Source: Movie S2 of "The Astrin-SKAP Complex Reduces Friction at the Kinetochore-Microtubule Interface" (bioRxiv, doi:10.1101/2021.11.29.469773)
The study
The authors use live imaging, siRNA depletion and laser ablation in human Rpe1 cells to ask what mechanical role the Astrin-SKAP complex has where kinetochores attach to spindle microtubules.

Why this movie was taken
It shows one metaphase Rpe1 cell treated with siRNA against SKAP, imaged about 24 h after transfection, with no laser ablation. Movie S1 is the matching control. The cell expresses GFP-CenpA (kinetochores) and centrin1-GFP (centrioles, used to mark the spindle poles); both are GFP and appear in the same grey channel. Cells with high GFP-CenpA may also show some signal on chromosome arms. Microtubules are not labelled. Single panel, spinning disk confocal, 100X objective with 1.5X lens, one frame every 3 s, 107 frames; printed clock in min:s from 00:00 to 05:18. Printed scale bar 10 µm. The siRNA treatment is known from the movie number and legend, not from a label in the frames.

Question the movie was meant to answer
How do kinetochores, and the two sisters of a pair, move over time in a metaphase cell depleted of SKAP?

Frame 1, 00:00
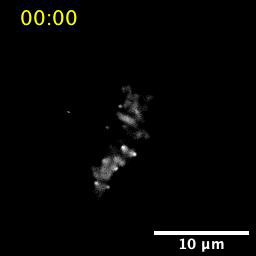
This is a human Rpe1 cell in metaphase. Each duplicated chromosome carries two sister kinetochores, built on CenpA chromatin, that bind microtubule bundles from opposite spindle poles. Microtubules grow and shrink while kinetochores hold their tips, so in normal cells pairs oscillate about the spindle equator, one sister leading poleward and the other trailing, with the centromeric chromatin between them stretching and recoiling like a spring. Astrin-SKAP concentrates at correctly attached kinetochores, where it could strengthen the grip, add friction or let the interface slide. Depleting SKAP tests which, because a changed interface should alter pair movement and sister separation.

The chromosomes are already largely aligned, forming a plate about 12 µm long. GFP-CenpA marks at least two likely sister pairs, in the middle and at one end, each about 1.3 µm apart and lying across the plate, consistent with bi-orientation and some tension. The hazier signal between kinetochores is probably GFP-CenpA on chromosome arms. A lone spot about 6 µm from the plate is probably a centrin1-marked pole; the opposite pole is not evident, perhaps out of focus. A fainter spot nearer the plate could be an off-plate kinetochore. Alignment therefore appears largely intact with SKAP depleted, but one frame cannot reveal movement or force.

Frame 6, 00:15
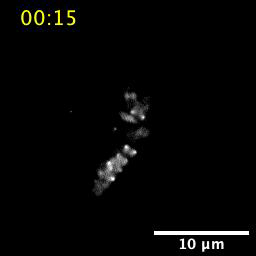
Within the plate, the clearest sister pair is relaxing: its separation falls gradually from about 1.35 to 1.0 µm over 15 s. The sister nearer the visible pole moves inward, away from that pole, while its partner hardly moves. The centromeric spring is probably recoiling as microtubules lengthen at the inward-moving kinetochore, though tilting of the pair out of the focal plane could also shorten the distance. The end pair keeps about 1.3 µm until 00:12 and then drops out, so this is one pair's fluctuation, not a plate-wide loss of tension.

The faint off-plate spot moves steadily about 0.8 µm toward the plate, farther than the presumed pole shifts the same way. That supports a kinetochore moving away from its pole on growing microtubules, though its sister cannot be identified. Thus kinetochores remain mobile after SKAP depletion, but no direction reversal is visible yet. Another likely pair, about 1.2 µm apart, appears in the other half of the plate, probably by entering focus.

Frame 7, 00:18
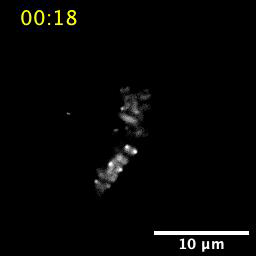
The clearest pair in the middle of the plate stays relaxed: its sisters sit about 0.9-1.0 µm apart, at most 0.1 µm closer than 3 s ago. Both remain bright, which makes loss of focus a less likely reason for the short spacing, though some tilt is still possible. The centromeric spring has therefore probably finished most of its recoil, and there is no sign yet of one sister leading poleward again.

Other pairs do not share this state. A likely neighbouring pair is now resolved at about 1.1 µm, and another at the plate's end near the lower pairs spans about 1.3 µm. SKAP depletion thus leaves some pairs apparently stretched while others are slack, as expected if each pair's microtubules switch independently.

The off-plate spot nearly stalls, while the presumed pole shifts about 0.35 µm away from the plate, perhaps partly by focal drift. Spots elsewhere in the plate vanish or appear too abruptly to track and are probably crossing the focal plane.

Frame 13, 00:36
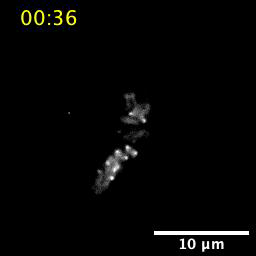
The best-resolved pair has settled into a steady, low-stretch state. Its sisters stay about 0.85-1.05 µm apart and its midpoint shifts only about 0.1 µm in 18 s, so growth and shrinkage at its two microtubule attachments are probably near balance. Neither sister has clearly begun to lead poleward.

Kinetochores elsewhere still move, slowly and in different directions. The off-plate spot, which had stalled, resumes after about 00:24 and travels roughly 0.35 µm toward the plate before fading, again consistent with microtubules growing at its attachment. A likely pair farther along the plate, past the steady pair, creeps about 0.4 µm the other way. A spot beyond it shifts similarly, so neighbouring chromosomes may be moving together or that half of the plate may be tilting, rather than each pair switching independently.

Near the opposite end, two bright kinetochores 1.5 µm apart emerge abruptly at 00:36, probably entering focus. If sisters, they are well stretched, so SKAP depletion has not left every centromere slack.

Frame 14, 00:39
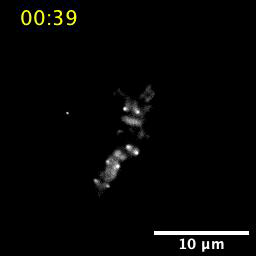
The steady pair remains in its low-stretch state: its sisters are still about 1.0 µm apart and have shifted by no more than 0.1 µm, so their microtubule attachments still seem nearly balanced and neither sister leads poleward.

The larger changes probably come from a different slice of the plate being in focus. At both ends, two-kinetochore sets now lie about 1 µm from where similar sets were 3 s ago. That would be about 20 µm/min, roughly ten times typical metaphase kinetochore speeds. The neighbouring pair also blurs while the presumed pole brightens. The newly sharp sets, if sisters, span about 1.3-1.4 µm across the plate, so centromeres stretched more than the steady pair still exist without SKAP. The 1.5 µm set noted at 00:36 is no longer in place, making it weak evidence for high tension.

The off-plate spot is still faintly visible and nearly stationary, so its earlier fading was probably partial defocus.

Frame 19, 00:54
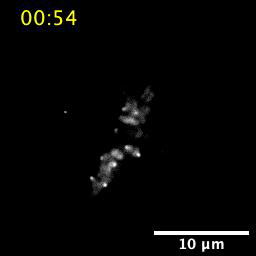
The steady pair leaves its low-stretch state. Its centromere stretches progressively from about 1.05 to 1.4 µm, mostly because the sister farther from the visible pole moves about 0.3 µm outward while its partner stays nearly put. That sister is probably being pulled by shortening microtubules while its partner's fibre lengthens little. SKAP-depleted kinetochores can therefore still load this centromere again after it relaxes.

Toward the lower end of the plate, another likely pair travels the opposite way, toward the visible pole, by about 0.5 µm. Its leading sister moves farther, so spacing rises from about 1.15 to 1.45 µm. The end pair shifts about 0.4 µm the same way while widening only from about 1.4 to 1.55 µm. The pole also moves about 0.25 µm that way, so drift explains part of these shifts, and the off-plate spot's poleward turn is only weak evidence of reversal.

A faint, intermittent spot beyond the plate, about 11 µm from the visible pole, may be the missing opposite pole, mostly out of focus.

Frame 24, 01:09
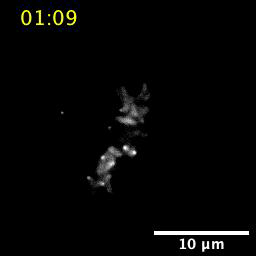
The formerly steady pair, at the middle of the plate, recoils again. Its centromere stays stretched at about 1.4-1.45 µm until 01:00, is still near 1.35 µm at 01:03, then shortens to about 1.1 µm by 01:09, mainly because the outer sister gives back its earlier excursion. Its microtubules have probably switched from shortening to growth. This completes one stretch-and-relax cycle without SKAP, so its grip can load and release a centromere.

The lower neighbour relaxes at the same time, from about 1.5 to 1.2 µm, both sisters moving inward, although one blurs, so tilt may contribute. The end pair keeps about 1.55-1.6 µm and merely drifts with the pole. In the opposite half, a likely pair widens from about 1.3 to 1.6 µm before blurring. Tension therefore varies pair by pair rather than collapsing across the plate.

The off-plate spot moves steadily poleward, closing on the pole by about 0.4 µm beyond shared drift. This strengthens the earlier weak evidence for a reversal, presumably driven by shortening microtubules.

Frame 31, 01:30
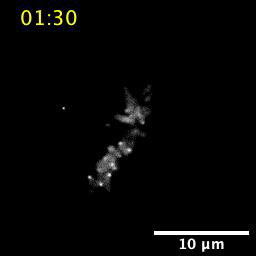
The middle pair now shows its first clear coordinated run. Until about 01:18 its centromere keeps recoiling, from roughly 1.05 to 0.9 µm, as the outer sister moves inward. Then the sister nearer the visible pole leads poleward by about 0.6 µm in 12 s, and the outer one trails by about 0.4 µm, restretching the centromere to about 1.15 µm. Microtubules are probably shortening at the leader and lengthening at the trailer. The pole stays almost still until the last frame and the adjacent chromosome barely moves, so drift is an unlikely cause. SKAP-depleted kinetochores can therefore still move directionally as a pair, at about 2-3 µm/min.

The end pair relaxes modestly, from about 1.55 to 1.4 µm, so its loading changes differently. A kinetochore sharpening beside it is probably entering focus, without an identifiable sister.

The off-plate spot's poleward run mostly stalls. The possible opposite pole reappears faintly around 01:15, again about 11 µm from the visible one.

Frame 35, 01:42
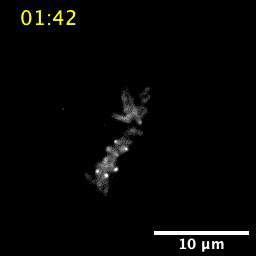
The middle pair continues its poleward run, and its centromere loads further. Separation rises steadily from about 1.15 to 1.4 µm because the sister nearer the visible pole advances about 0.55 µm while its partner follows by only about 0.3 µm. Several neighbouring kinetochores and chromosome arms also shift roughly 0.3 µm that way, so the trailing sister may merely be moving with the plate. The added stretch cannot come from that shared shift. Microtubules at the leader are probably still shortening, while the trailing fibre lengthens too slowly to keep pace. After SKAP depletion, this pair's trailing attachment thus still seems to resist being pulled.

The lone kinetochore near the plate's end gains a likely sister from 01:36, about 1.1-1.2 µm away across the plate. The original end pair, the visible pole and the off-plate spot fade around the same time, so a focus change probably explains these appearances and losses. The off-plate spot had hardly moved, leaving its poleward run paused.

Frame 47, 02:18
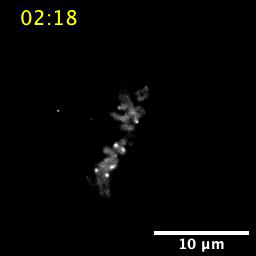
The middle pair ends its poleward run and its centromere recoils. Until about 02:00 it stays loaded, with the sisters about 1.35-1.45 µm apart while both creep poleward by about 0.3-0.4 µm. The pole itself recedes about as far, so this creep is probably the spindle carrying the pair rather than further travel toward the pole. Spacing then falls to about 0.9 µm by 02:18, most of it between 02:06 and 02:12. The sister nearer the visible pole reverses and moves inward by about 0.5 µm, while its partner, which had trailed by about 0.35 µm, nearly stops. The former leader has therefore probably switched to growing microtubules first, releasing the spring before its partner starts to pull. This is the pair's first clear leader-initiated reversal, so SKAP depletion has not locked the attachment in one state.

The lower bright neighbours, if sisters, instead widen slightly, from about 1.0 to 1.25 µm.

The off-plate spot resumes moving poleward, closing from about 5.0 to 3.6 µm between 01:48 and 02:18. That speed fits microtubule shortening, but the lack of visible sister or arm signal leaves its kinetochore identity uncertain.

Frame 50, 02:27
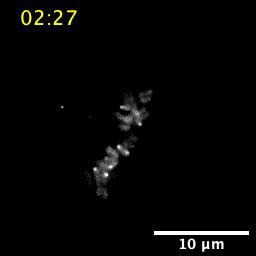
The middle pair completes its reversal and now runs toward the opposite pole. The sister farther from the visible pole advances about 0.55-0.6 µm in 9 s while its partner follows by about 0.35 µm, restretching the centromere from about 0.9 to 1.1 µm, mostly by 02:24. The new leader's microtubules have probably switched to shortening after the old leader had already released the spring. Without SKAP, the two attachments can therefore still exchange roles within seconds.

Part of this motion is shared. One end of the plate moves away from the visible pole by about 0.4 µm, the other end shifts slightly the opposite way, and the pole itself swings about 0.6 µm, so the spindle is probably rotating by a few degrees. Allowing for that, the pair's own run is roughly 0.3 µm; the added stretch is not explained by in-plane rotation.

The lower likely pair stays near 1.25 µm. The off-plate spot lies closer to the pole, about 3.1 µm away, mainly because the pole moved.

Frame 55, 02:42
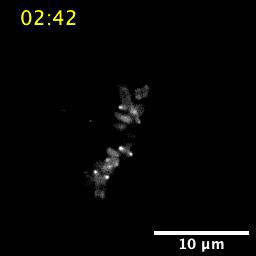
The middle pair continues toward the opposite pole, now more slowly, and its centromere loads further. Separation rises from about 1.05 to 1.2 µm by 02:36 and then levels off. The sister farther from the visible pole advances about 0.4 µm and its partner follows by about 0.25 µm. Microtubules are probably still shortening at the leader while the trailing attachment lengthens too slowly to match, so resistance to pulling now appears on both sides of this pair in turn, despite SKAP depletion.

Shared movement may explain much of the trailer's motion. The lower likely pair shifts about 0.3 µm, mainly along the plate, with its spacing little changed at about 1.3-1.35 µm; the other half of the plate edges the opposite way.

The visible pole blurs from 02:39, probably by defocus. The off-plate spot reappears about 0.4 µm from its earlier position, still roughly 3 µm from the pole. It has probably been carried with the spindle, with no clear poleward progress of its own.

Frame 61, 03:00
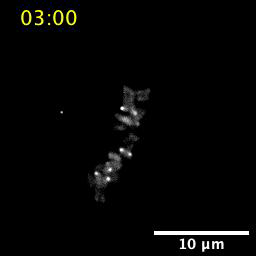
The middle pair's run toward the opposite pole ends and its centromere relaxes. Spacing holds near 1.2 µm until about 02:48, then falls gradually to about 1.0 µm by 03:00. The sisters close by only 0.1-0.15 µm each, but neighbouring chromosomes shift about 0.2 µm, mostly along the plate. Relative to them, the recoil comes mainly from the sister farther from the visible pole, which had been leading. Its microtubules have probably switched from shortening to growth, while its partner does not yet clearly pull poleward. Without SKAP, the leader at either side of this pair can thus apparently release tension first, although this recoil is smaller and slower than the one before 02:18, and slight tilt could contribute.

The lower likely pair stays stretched at about 1.3-1.4 µm while carried with the plate, so relaxation remains pair-specific. The visible pole sharpens as the off-plate spot fades, probably through a focus change, leaving that spot's fate unresolved.

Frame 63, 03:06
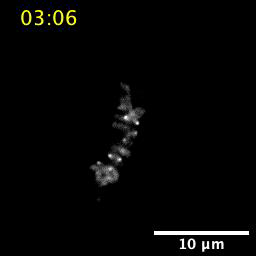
A different layer of the plate is now in focus, because of either a focus change or the spindle tilting, so this interval says little about force. The middle pair, last about 1.0 µm apart, loses its sharp GFP-CenpA spots by 03:03. Its hazy chromosome stays within roughly 0.2 µm of the same place, so whether either sister began pulling poleward after the recoil is unknown.

The sharp pair now beside it, about 1.1 µm apart, is not the middle pair relocated. It emerges from the adjacent hazy chromosome, already there at 03:00, and so provides a second, modestly stretched pair to follow. The lower 1.3-1.4 µm pair fades too. The kinetochore next to it holds its position and gains a possible sister about 1.35 µm away. In the other half of the plate, a likely pair about 1.3 µm apart replaces one that blurs. Several likely pairs thus remain separated across the plate without SKAP. The visible pole also disappears, so shared drift cannot be checked.

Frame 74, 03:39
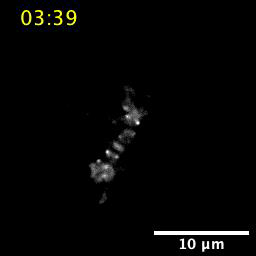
The newly sharp pair goes through a small, slow load-and-release cycle. Its centromere stretches from about 1.1 to 1.25 µm by 03:24, because one sister shifts about 0.5 µm in its own poleward direction while its partner follows by about 0.3 µm. It then eases back to about 1.05-1.1 µm as both sisters nearly stop. Microtubules probably shortened briefly at the leader before growth and shrinkage came back near balance. The hazy neighbouring chromosome and the cluster at the lower end move roughly the same way, so most of the pair's travel is shared plate movement, perhaps slight rotation. The extra stretch is not explained by in-plane movement alone.

The pair in the other half stays almost in place at about 1.1-1.3 µm. At the lower end, the possible pair shortens from about 1.35 to 0.9-1.0 µm, mainly through its sister inside the arm haze, so either relaxation or mispairing is possible. Kinetochores stay aligned without SKAP, with small, pair-specific tension changes. With no clear pole in focus, the driving force remains unresolved.

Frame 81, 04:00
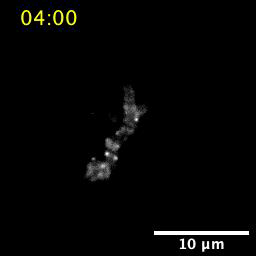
Neighbouring chromosomes now move independently across the plate. The sharp pair stays near balance: its sisters remain about 1.0-1.1 µm apart and its midpoint shifts only about 0.2 µm in 21 s. The adjacent hazy chromosome meanwhile slides about 0.6-0.7 µm across the plate, near 2 µm/min. Chromosomes at the lower end follow the same way, mostly after 03:48, by about 0.4 µm. The resting pair lies between these movers, so uniform spindle drift cannot explain the difference. Each chromosome's own microtubules probably set its movement, even without SKAP.

At the lower end, the outer kinetochore advances about 0.6 µm while its possible sister follows by about 0.35 µm, so spacing rises from about 0.9-1.0 to 1.2 µm. If they are sisters, this centromere is reloading, probably through shortening microtubules at the leader, but the arm haze and the leader's dimming keep this tentative.

In the other half, one sister of the likely 1.3 µm pair disappears, probably by defocus, so its tension can no longer be followed.

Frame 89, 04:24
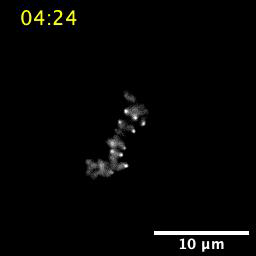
The followed pair relaxes slowly while hardly moving. Its sisters close from about 1.0 to 0.8 µm between 04:00 and 04:18, as the midpoint shifts only about 0.2 µm. The centromeric spring is probably slackening with growth and shrinkage near balance at its two attachments, although the outer sister dims, so tilt may shorten the apparent distance. This pair therefore becomes slack without SKAP but makes no clear directed run.

Between 04:18 and 04:24 the pair jumps about 0.4 µm away from the side where the visible pole had been, and its spacing returns to about 1.0 µm. Many kinetochores sharpen together over the same 6 s, so a focus change or spindle tilt is the likelier cause than microtubule pulling.

The lower possible pair holds near 1.2 µm before blurring, pausing its tentative reloading. A kinetochore beside the lower cluster brightens almost in place from 04:15. In the other half, a kinetochore that had barely moved gains two possible partners, about 1.05 and 1.2 µm away. Another set spans 1.7 µm, but one member appears 0.9 µm from its predecessor within 3 s, so it is weak evidence for unusually high tension.

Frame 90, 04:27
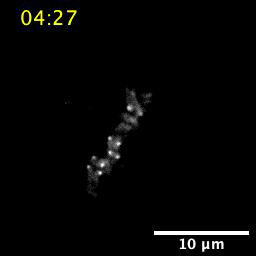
A different layer of the spindle comes into focus here, by focal change or tilt, so most of this interval's change is not kinetochore movement. The followed pair seems to persist. Its sisters are about 0.9 µm apart, against 1.0 µm before, and shift about 0.3-0.4 µm toward the visible pole's side. That largely returns them to their place of 9 s ago, so the jump at 04:24 was probably tilt or refocusing rather than a run followed by recoil.

The adjacent hazy chromosome now shows a likely pair about 1.1 µm apart. It may be the middle pair returning, but its identity was lost for over a minute, so its history cannot be joined. At the lower end, two newly sharp sets span about 1.2 and 1.35 µm, and one in the other half spans about 1.3 µm. The 1.7 µm set is gone, which further weakens it as evidence for high tension.

Without SKAP, likely pairs in this layer too remain aligned across the plate, with modest, varied stretch. A faint double spot about 6 µm away may be a pole's two centrioles, still too dim to use as a reference.

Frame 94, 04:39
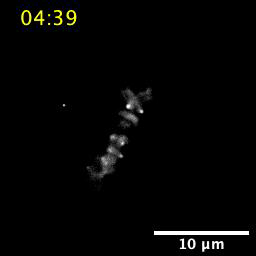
The followed pair reloads its centromere. The sisters separate step by step from about 0.9 to 1.3 µm in 12 s, mainly because the sister farther from the sharpening pole moves about 0.3 µm outward, near 1.5-2 µm/min, while its partner edges at most 0.1 µm the other way and otherwise slips along the plate. Microtubules are probably shortening at the leader while the partner's attachment resists following. In-plane rotation cannot add length, though a pair tilting back into the focal plane could contribute.

The adjacent likely pair moves the same way by about 0.3-0.4 µm, mostly in the last 3 s, and widens only from about 1.05 to 1.2 µm. Part of the travel may therefore be shared, but the stretch differs between chromosomes. The other-half pair widens slightly, from about 1.3-1.4 to 1.5 µm. Centromeres without SKAP thus still load late in the movie.

The lower likely pairs lose their sharp kinetochores, probably by defocus. The faint spot seen earlier becomes a distinct point from 04:30, supporting its identity as a centrin1-marked pole.

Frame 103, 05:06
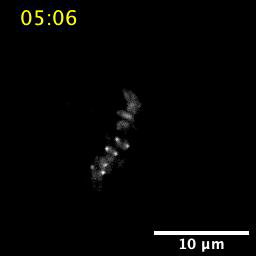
Neighbouring chromosomes move in opposite directions while their centromeres load differently. The followed pair first relaxes: its sisters close from about 1.3 to 1.0 µm between 04:42 and 04:48, mainly because the outer sister, which had been leading, moves inward, though refocusing of its blurred partner could contribute. Spacing holds there until 05:00. By 05:06 the sister nearer the visible pole has moved poleward by about 0.3 µm since 04:57 and its partner has followed almost as far, so the centromere restretches only slightly, to about 1.05 µm. Microtubules have probably begun shortening at the new leader, a likely but still weakly marked exchange of roles.

The adjacent pair instead creeps about 0.55 µm away from that pole at a nearly constant 1.25-1.3 µm, while the hazy chromosomes beyond it edge poleward. Neither drift nor rigid rotation explains this pattern, so control without SKAP still appears chromosome-specific.

The other-half pair and the pole fade by 05:06 as lower kinetochores sharpen, probably through a focus change. A faint off-plate spot reappears about 3 µm from the pole, its identity still uncertain.

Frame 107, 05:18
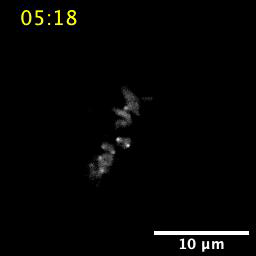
The followed pair continues the poleward run that began by 05:06, while the pair beside it holds still. The leading sister advances about 0.4 µm and its partner about 0.3 µm, so the centromere stretches from about 1.05 to 1.2 µm by 05:12 and stays close to that. Microtubules are probably shortening at the leader faster than the trailing fibre lengthens, supporting the role exchange suggested earlier. Both spots blur at 05:09, when most of the widening appears, so the stretch is less certain than the movement. Neither sister advances clearly in the last 3 s.

The adjacent pair stops its creep and stays near 1.2 µm, while hazy chromosomes on its other side shift poleward by about 0.3 µm. Neighbours moving around a stationary pair again point to local control of each chromosome rather than spindle drift.

New kinetochores in both halves probably come from a focus change. The pole reappears only briefly, with the off-plate spot still about 3 µm away and unidentified. The movie ends in metaphase: SKAP-depleted pairs still move, stretch and relax, but judging their speed or damping needs the control.

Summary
Sister kinetochores hold microtubules from opposite poles and are linked by springlike centromeric chromatin. As the microtubules shorten and grow, they move each pair and load or release the spring.

In this SKAP-depleted cell the plate stays aligned and in metaphase from 00:00 to 05:18. The middle pair relaxes by 00:18, rests near 1 µm until 00:39, then stretches to about 1.45 µm (00:54-01:00) and recoils (01:09). It runs toward the visible pole from about 01:18, loading to about 1.4-1.45 µm; the last part of that travel matches the pole's own shift. Between 02:06 and 02:18 the leader lets go, and by 02:27 the pair is moving the other way, partly with a rotating spindle. That run ends around 03:00, and the pair leaves focus by 03:03.

A second pair, followed from 03:06, goes through a small load-and-release cycle, slackens to about 0.8 µm (04:18), stretches to 1.3 µm (04:39), relaxes (04:48), and runs toward the visible pole (from about 04:57). Other pairs load on their own schedules. Microtubules are unlabelled, so their growth and shrinkage are inferred.

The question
Without SKAP, pairs still move in both directions, at roughly 2 µm/min in the clearest runs before correcting for spindle movement, and reverse (02:06-02:27, and probably 04:48-05:18). Separation in the two pairs followed longest varies between about 0.8 and 1.45 µm, averaging 1.05-1.15 µm; other likely pairs average 1.2-1.5 µm. In the matching control movie (Movie S1), nine pairs measured the same way averaged 0.8-1.1 µm. Published RPE1 cells have a median near 1.04 µm (PMC12935310). Centromeres therefore look more stretched in this cell, as expected if the attachment yields less easily without SKAP. This is one cell per condition, with some sister assignments uncertain and 2D distances.

In three runs here the trailing sister moved at about two thirds of the leader's speed, which widens the pair (01:18-01:48, 02:15-02:36, 04:57-05:15). That fits a trailing attachment that resists sliding, but in five control runs the ratio ranged from about 0.6 to 1.0, so the movies overlap. Speed, and whether force or grip changed, cannot be settled from them. The followed pair's apparent jump at 04:24 came with a focus change and is not evidence for movement.

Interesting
1. The former leader reversed before its partner pulled (02:06-02:18), and probably let go first again, more weakly, around 02:48-03:00. In HeLa cells the leader switches first in about 54% of reversals and the trailer in about 35% (PMC4764575), so this order is ordinary and need not come from SKAP loss. I am fairly sure of the first event. Test: measure switch order in many control and depleted pairs with labelled microtubules and faster 3D imaging.

2. A pair rested while chromosomes on both sides moved (03:39-04:00), and neighbours moved in opposite directions (04:48-05:06). Neighbouring kinetochores have been reported to move in a correlated way, perhaps through cross-linked fibres (discussed in PMC12935310), so coupling here may be weak or local. I am moderately sure of the movement; whether SKAP matters is unknown. Test: correlate neighbour motion against distance in both conditions, correcting for pole movement.

3. An off-plate spot moved toward the plate, then poleward from about 5.0 to 3.6 µm from the pole (01:48-02:18). A very faint spot then stays near 3 µm in many later frames, probably the same one. It could be an unaligned kinetochore or a centrin1-GFP particle carried along microtubules. The control cell also has a lone faint spot about 2-4 µm from one pole, so such a spot is not by itself a sign of SKAP loss. Identity is uncertain. Test: image separately coloured CenpA and centrin1 with a DNA label in 3D.

